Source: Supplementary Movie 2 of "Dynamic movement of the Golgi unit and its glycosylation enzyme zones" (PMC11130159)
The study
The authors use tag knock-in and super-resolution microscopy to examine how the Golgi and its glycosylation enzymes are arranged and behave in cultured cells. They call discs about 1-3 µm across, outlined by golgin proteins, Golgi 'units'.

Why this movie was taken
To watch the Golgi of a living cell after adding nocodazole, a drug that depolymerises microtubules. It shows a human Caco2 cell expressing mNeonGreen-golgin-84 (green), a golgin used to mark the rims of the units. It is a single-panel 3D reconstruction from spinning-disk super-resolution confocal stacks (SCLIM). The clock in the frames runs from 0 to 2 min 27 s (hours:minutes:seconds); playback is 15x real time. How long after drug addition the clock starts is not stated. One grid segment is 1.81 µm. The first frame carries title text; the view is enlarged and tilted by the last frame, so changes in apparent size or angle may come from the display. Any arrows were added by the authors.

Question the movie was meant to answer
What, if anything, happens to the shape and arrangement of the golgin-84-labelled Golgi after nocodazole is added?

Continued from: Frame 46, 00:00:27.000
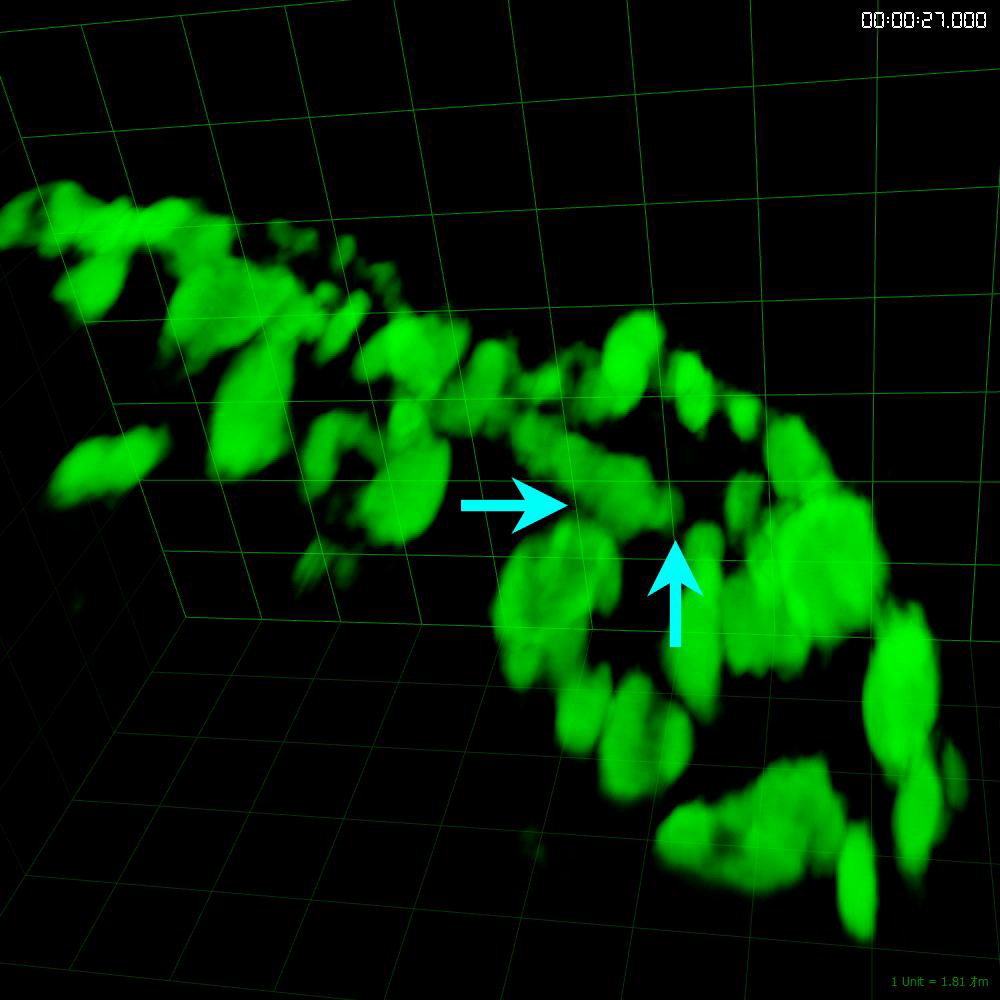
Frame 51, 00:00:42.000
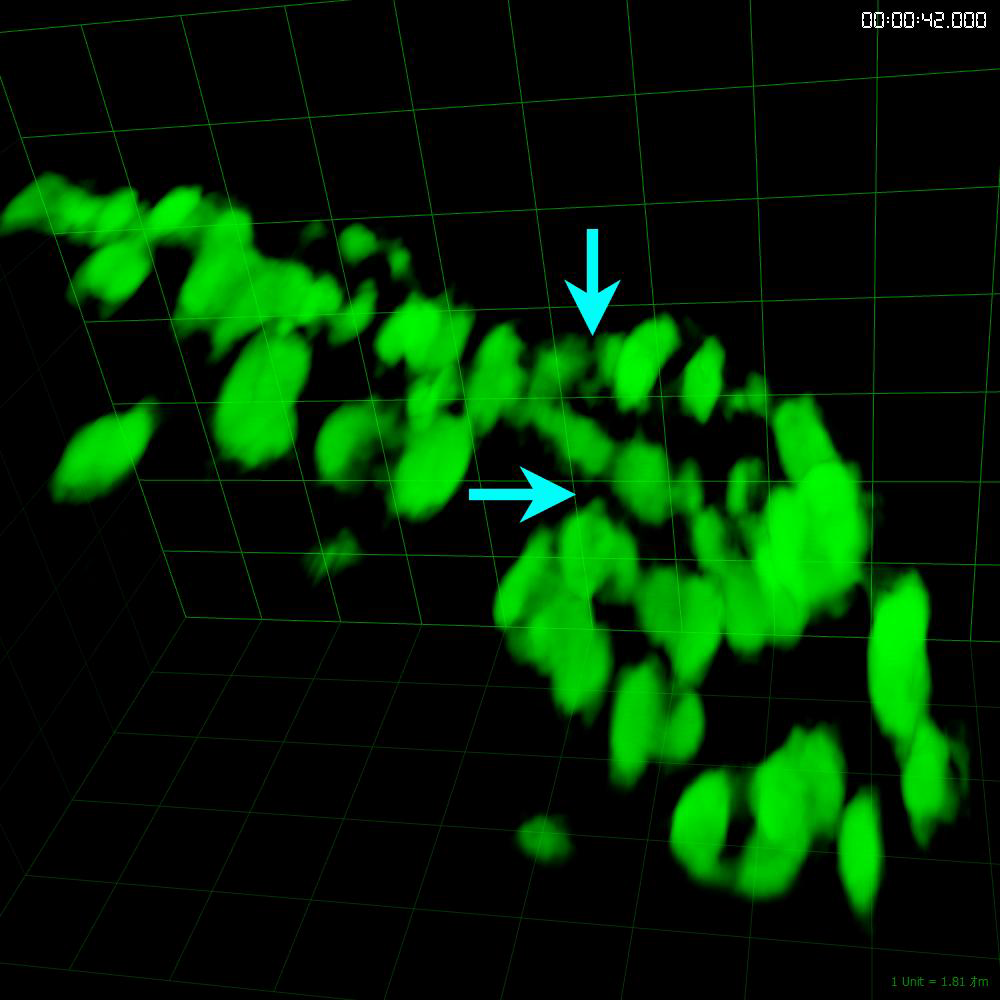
The Golgi keeps losing links, but its pieces also regain contact, so this is local rearrangement rather than steady dispersal. The arm begins to part from the bridge at 33–36 s, touches it again briefly at 39 s, and is clear of it by 42 s. The earlier break goes the other way: the gap between the bridge's far tip and the large cluster, open at 27–30 s, is closed again by golgin-84 membrane from about 36 s. The bridge then pinches along its length, leaving a rounded body about 1 µm across, with the small fragment beyond it now linked toward the cluster. The outer strand also thins to faint golgin-84 remnants beside a compact oval, at the authors' new arrow.

A small body moves away from its larger neighbour and meets the arm by 36–39 s. The arm itself becomes lobed, so its compact oval was not a settled end state. Pinching with rounding fits scission or retraction of narrow membrane; the new contacts could be fusion, tethering or overlap.

At the looser end, the hole in the large body is open again by 30 s and stays open, so its partial filling was brief. It could be a rim seen as the unit tilts, or golgin-84 redistributing.

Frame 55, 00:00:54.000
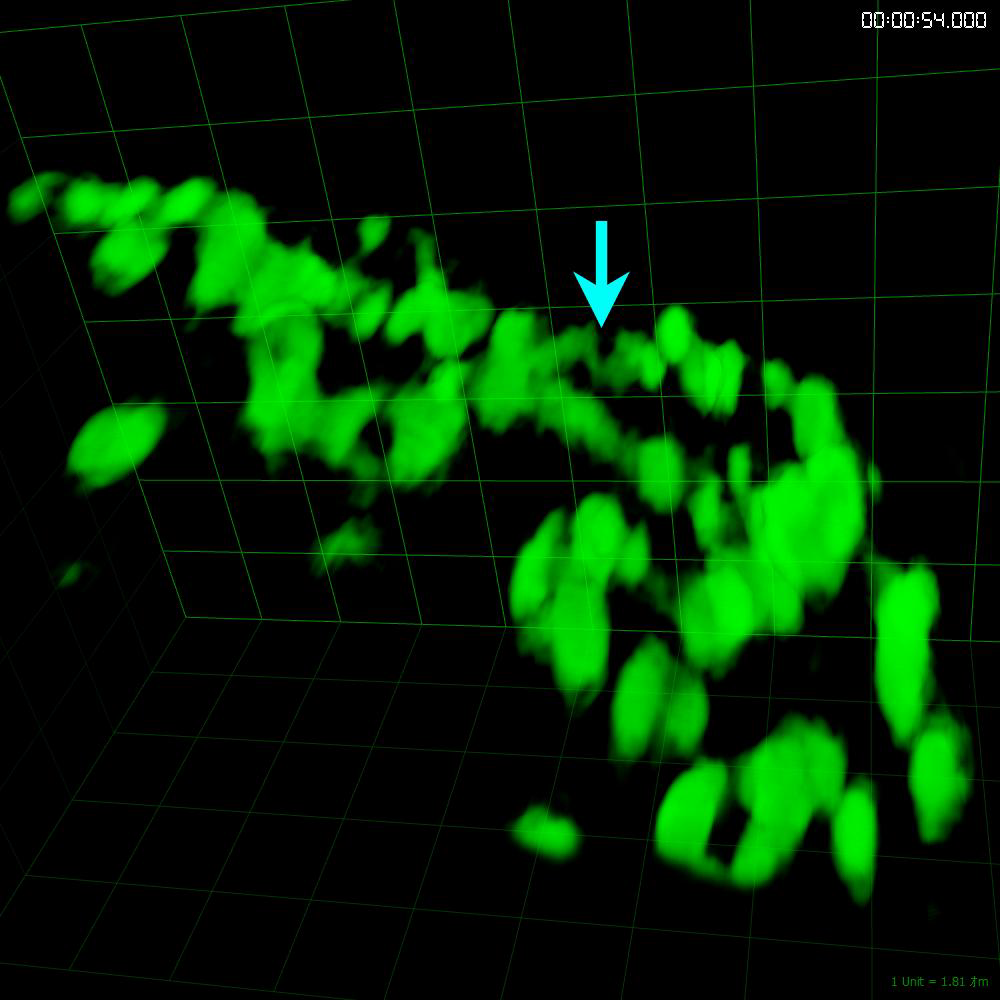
The Golgi keeps its break between arm and bridge while its neighbouring pieces make new contacts, so lost links are not yet spreading the units apart. That golgin-84 gap has stayed open for about 12 s after its last brief contact, longer than the flickers seen so far. The arm itself becomes more clearly divided into lobes. The outer strand is less settled: faint threads shift around the arrow and only a dim one still crosses at 54 s, while the ovals beyond it become a chain of smaller bodies.

In the large cluster at the bridge's other end, three separate bodies draw together. The middle one arches toward one neighbour by 45–48 s and meets the other by 51 s, leaving a hollow between them. Fusion, tethering or overlap could each explain this; if it is fusion, the machinery joining membranes still works in the presence of the drug.

At the looser end, the hole persists with a thin edge closing it, favouring a rim-like arrangement over a passing loss of marker.

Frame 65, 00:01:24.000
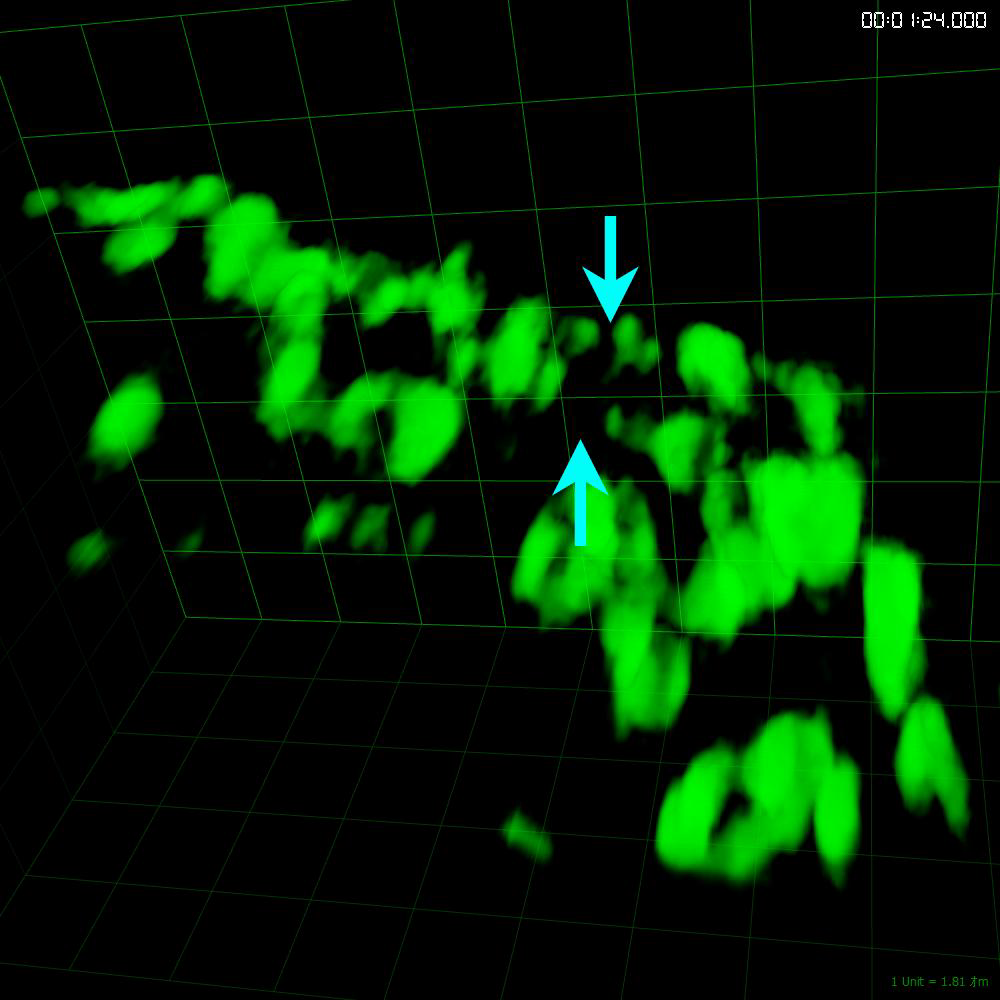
The Golgi loses its last clear golgin-84 links across this middle region, and this break widens. The outer strand parts at the authors' arrow by 57 s and does not reconnect. The strand running from the central body toward the rounded body beside the large cluster thins at about 60 s, holds by a narrow contact through 66 s, and parts by 69 s. The stump on the central body then largely withdraws, leaving a gap of roughly 1 µm by 84 s. The outer strand's remains resolve into small separate bodies, while the ovals beyond it condense into one. Thinning, rupture and recoil fit scission of a stretched tubular link. Failing microtubule support could be the reason, but the marker cannot show it. My earlier statement that lost links were not spreading the units apart no longer holds here.

The pieces remain dynamic: the arm opens gaps between its lobes, and its tail meets a neighbouring body by 84 s, through fusion, tethering or overlap. At the looser end, the rim around the hole thickens along its once-thin edge, supporting a unit that keeps its form while links fail.

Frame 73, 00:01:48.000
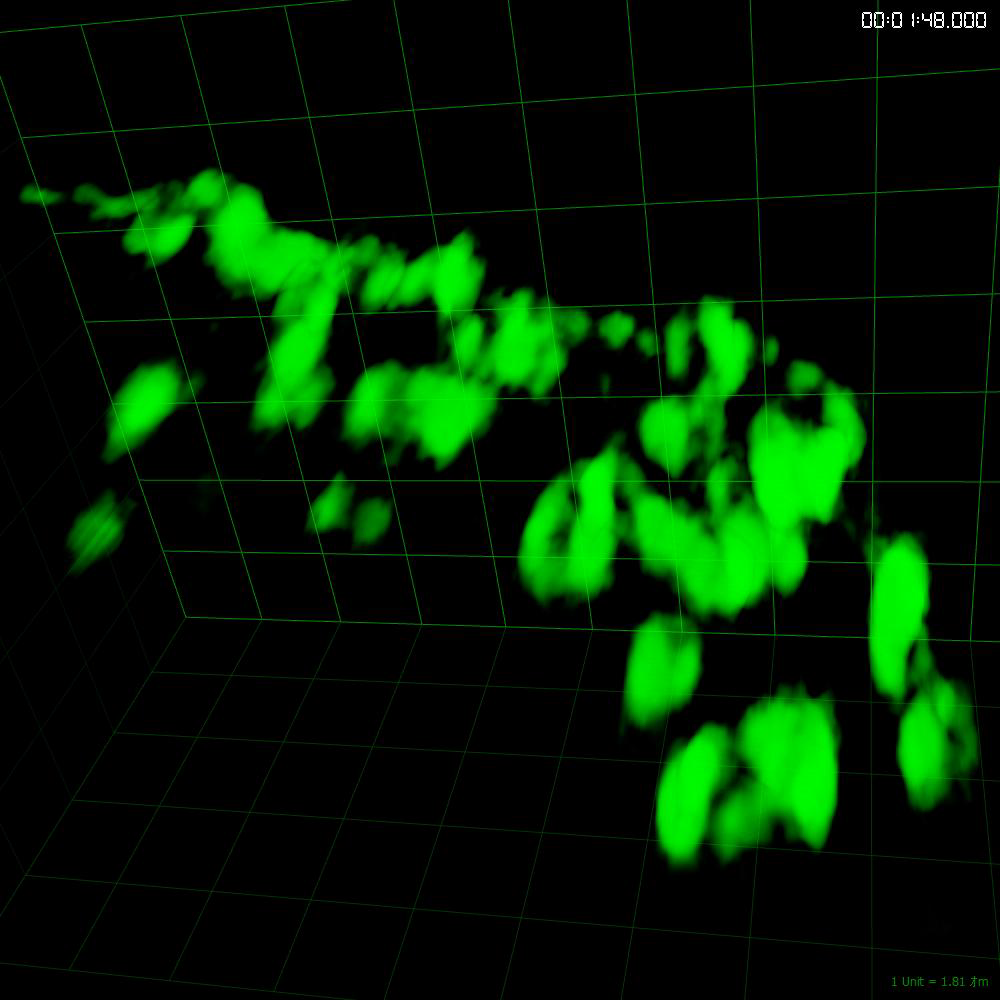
The Golgi is now exchanging links rather than simply losing them, while the arrowed breaks from the earlier interval do not heal into a firm connection. In the cluster beyond the breaks, a limb that ran between the arm, now a hollow body, and the oval below it swings against its other neighbour by about 93 s and merges with it in outline. Its contact with the oval then narrows and parts by about 105 s, leaving an oval roughly 1.5 µm long isolated. This fits fusion or tethering on one side and scission on the other, though overlap could mimic the new contact.

The stump left on the rounded body at the lower break withdraws completely by 93 s. Small golgin-84 bodies line up across the upper break at 96–105 s without joining, then separate again, so they probably are remnants or carriers. The oval beyond them bends into a hook with a hollow.

At the looser end, one edge of the rim fades to a dim line by 108 s, but golgin-84 still closes the hole. The unit therefore keeps a rim-like outline, though either tilting or golgin-84 redistribution could be thinning that edge.

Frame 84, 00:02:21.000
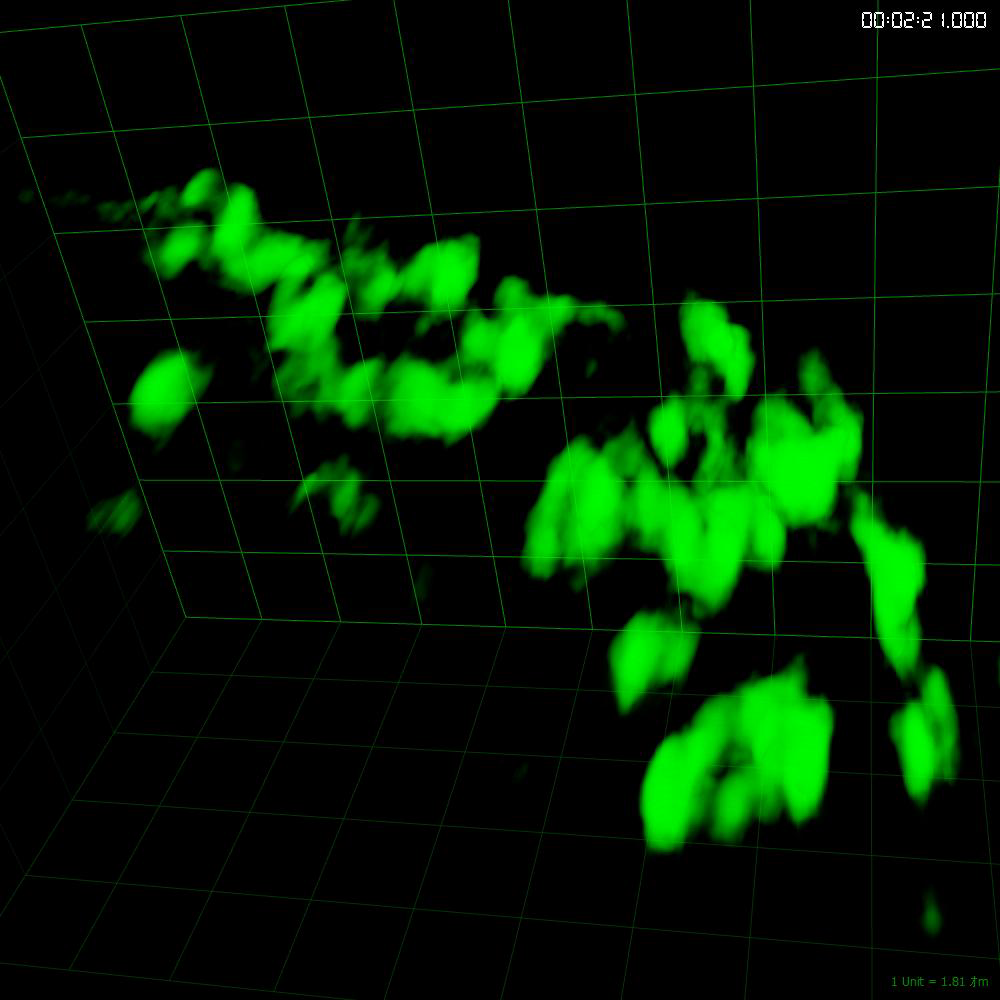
The Golgi pieces keep making new contacts, yet the upper break stays open. The firmest new contact is between the central body and its large neighbour, which merge in outline from about 111 s and stay joined. On the far side of that neighbour, a limb that was clearly separate at 108 s is linked by about 129 s, and by 141 s the bodies form a lumpy chain around an open space, through fusion, tethering or overlap. Across the breaks, the arm's hollow body divides into lobes around 126 s and joins the neighbouring cluster broadly from 135 s. Small golgin-84 bodies in the upper break collect into a faint tail on one side, but a gap of about 1 µm remains. Membrane contact is therefore still possible in the drug; why some links last and others do not cannot be read here.

At the looser end, the rim's dim edge opens briefly at 117 s and again around 129 s, then closes by 135 s, so rim-like organisation recovers within seconds. The isolated oval nearly touches the cluster at 126 s but makes no lasting link.

The strand at the ribbon's far end breaks into faint beads, losing most of its golgin-84 signal between 105 and 141 s. It may have vesiculated or retracted, or left the imaged depth.

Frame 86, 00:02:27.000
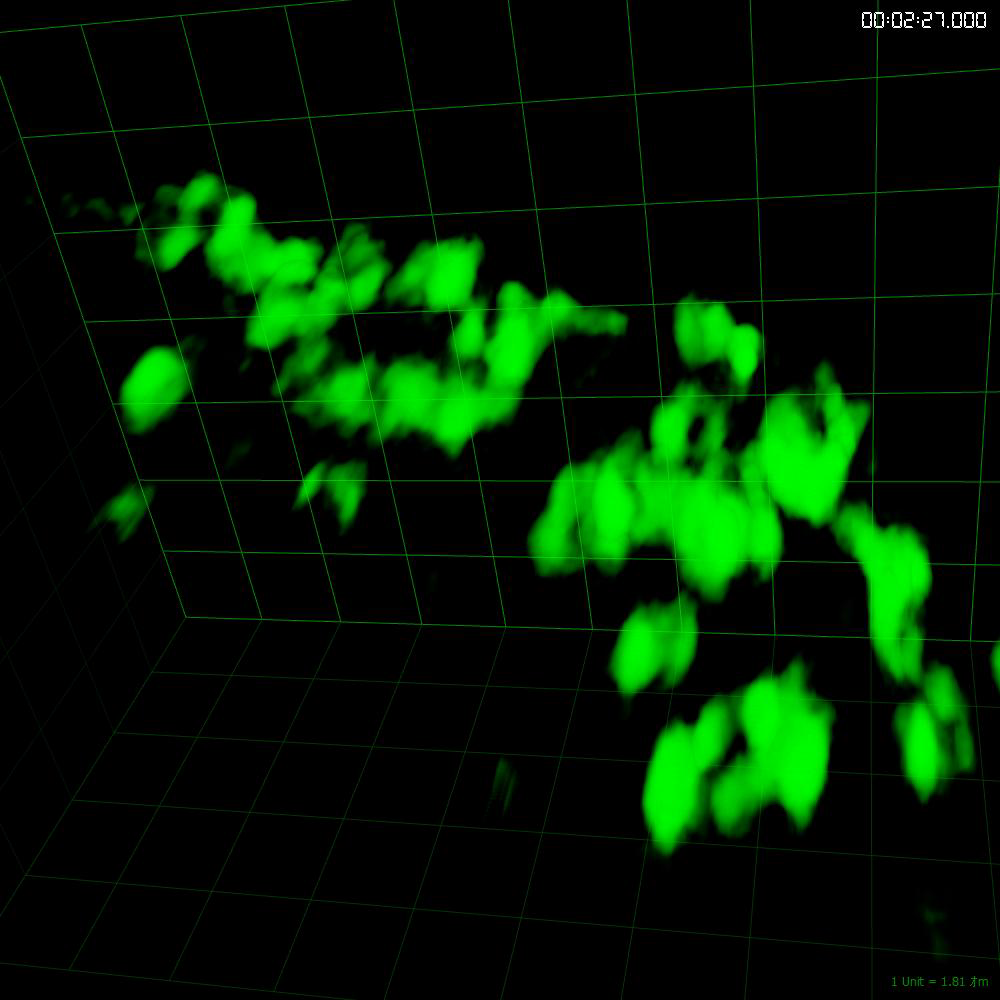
The Golgi ends the recording as a field of mostly unit-sized pieces that still exchange contacts without scattering. Beside the upper break, the pair of bodies gains a broader golgin-84 link to the neighbouring cluster by 144 s, then largely loses it by 147 s. The rounded body beside them and a neighbouring strand now outline a ring about 1.3 µm across, resembling a small unit rim, although overlap could produce it. The break itself stays open, even as its tail becomes firmer.

The lumpy chain I described as linked weakens on its outer side, so those contacts were not all stable. The large body beyond the isolated oval shows a wider hole, favouring reversible tilting or golgin-84 redistribution over permanent filling.

Over 147 s, links changed more than the pieces' general arrangement, which supports units persisting as their connections turn over. The whole Golgi has also shifted together by roughly 1–2 µm, and its visible golgin-84 area is about 30% smaller than at clock zero. Movement in depth and fading of the label could therefore hide thin links, though not the relative widening of the main break. Nothing here separates a nocodazole effect from the normal turnover of Golgi links.

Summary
The Golgi ribbon joins stacks laterally, and in other work microtubules and dynein help hold it together, while nocodazole scatters it over tens of minutes to hours. Golgin-84 marks the rims of Golgi units here. At clock zero this Caco2 cell's Golgi is a compact but lumpy ribbon with narrow bridges; apparent changes before the clock starts come from zoom and tilt.

The links then change within seconds. The strand to the large cluster flickers from 15 s, is open at 27–30 s and is rejoined by 36 s, so this first break does not last. Others do: the arm leaves the bridge by 42 s, the outer strand parts by 57 s, and the central strand parts between 66 and 69 s, leaving a gap of roughly 1 µm by 84 s. The stumps withdraw by 93 s, suggesting scission or recoil.

Pieces also make contacts. The central body merges in outline with a neighbour from 111 s, a chain forms by 129–141 s, the arm joins the neighbouring cluster from 135 s, and a ring appears by 147 s, through fusion, tethering or overlap. Most larger pieces stay about 1–3 µm across, change shape repeatedly and remain close together, so the links are less stable than the units.

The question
Partly answered. After nocodazole, the golgin-84-labelled ribbon loses several narrow connections and becomes a set of mostly unit-sized pieces that keep reshaping and touching but do not scatter. The step from 66 to 69 s, when the central strand parts, and the gap at 84 s show this best. At 147 s the main break is still open, while other pieces have joined.

The movie does not show that nocodazole caused these changes. It has no pre-drug frame, no microtubule label and no stated delay after drug addition. In the study's Supplementary Movie 5, where no drug is mentioned, a tubule extends from a unit of a Caco2 cell and separates within one 3 s step. Supplementary Movie 7, of a golgin-84 knock-in cell with no drug mentioned, shows many separate rings at the start and units detaching and attaching over 25 min. Link turnover alone is therefore not a drug effect; a higher rate of loss would be, and that needs counts from many cells. The washout movie (Supplementary Movie 3) starts with pieces spread widely, a state this cell does not reach. Here the whole Golgi also shifts by roughly 1–2 µm and its visible area falls by about 30%, so thin links may fade from view. Golgin-84 gaps could hide continuous membrane, and axial blur limits judgments of contact.

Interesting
The rim at the looser end partly fills at 27 s, is open again by 30 s, and loses one edge briefly at 117 s and 129 s before closing by 135 s. Golgin-84 may redistribute around a stable disc, or the disc may tilt. I am moderately sure of the change and unsure of its cause. Co-imaging a cisternal enzyme and a second rim golgin would separate these.

Breakage and new contact occur together, as in the cells without stated drug. Membrane joining may continue without microtubules, so the ribbon could depend on the balance of fission and fusion. I am fairly sure of the contacts, less so of fusion. Photobleaching or photoactivating a Golgi membrane protein would test whether joined pieces exchange contents.

The strand at the ribbon's far end fades progressively from about 60 s and is reduced to faint beads by 147 s. It may have retracted, vesiculated or lost golgin-84; the shared shift of the Golgi could also carry it out of the imaged depth, and bleaching would hit thin strands first. I have low confidence in the cause. A second membrane marker, a deeper stack and matched untreated cells would help.

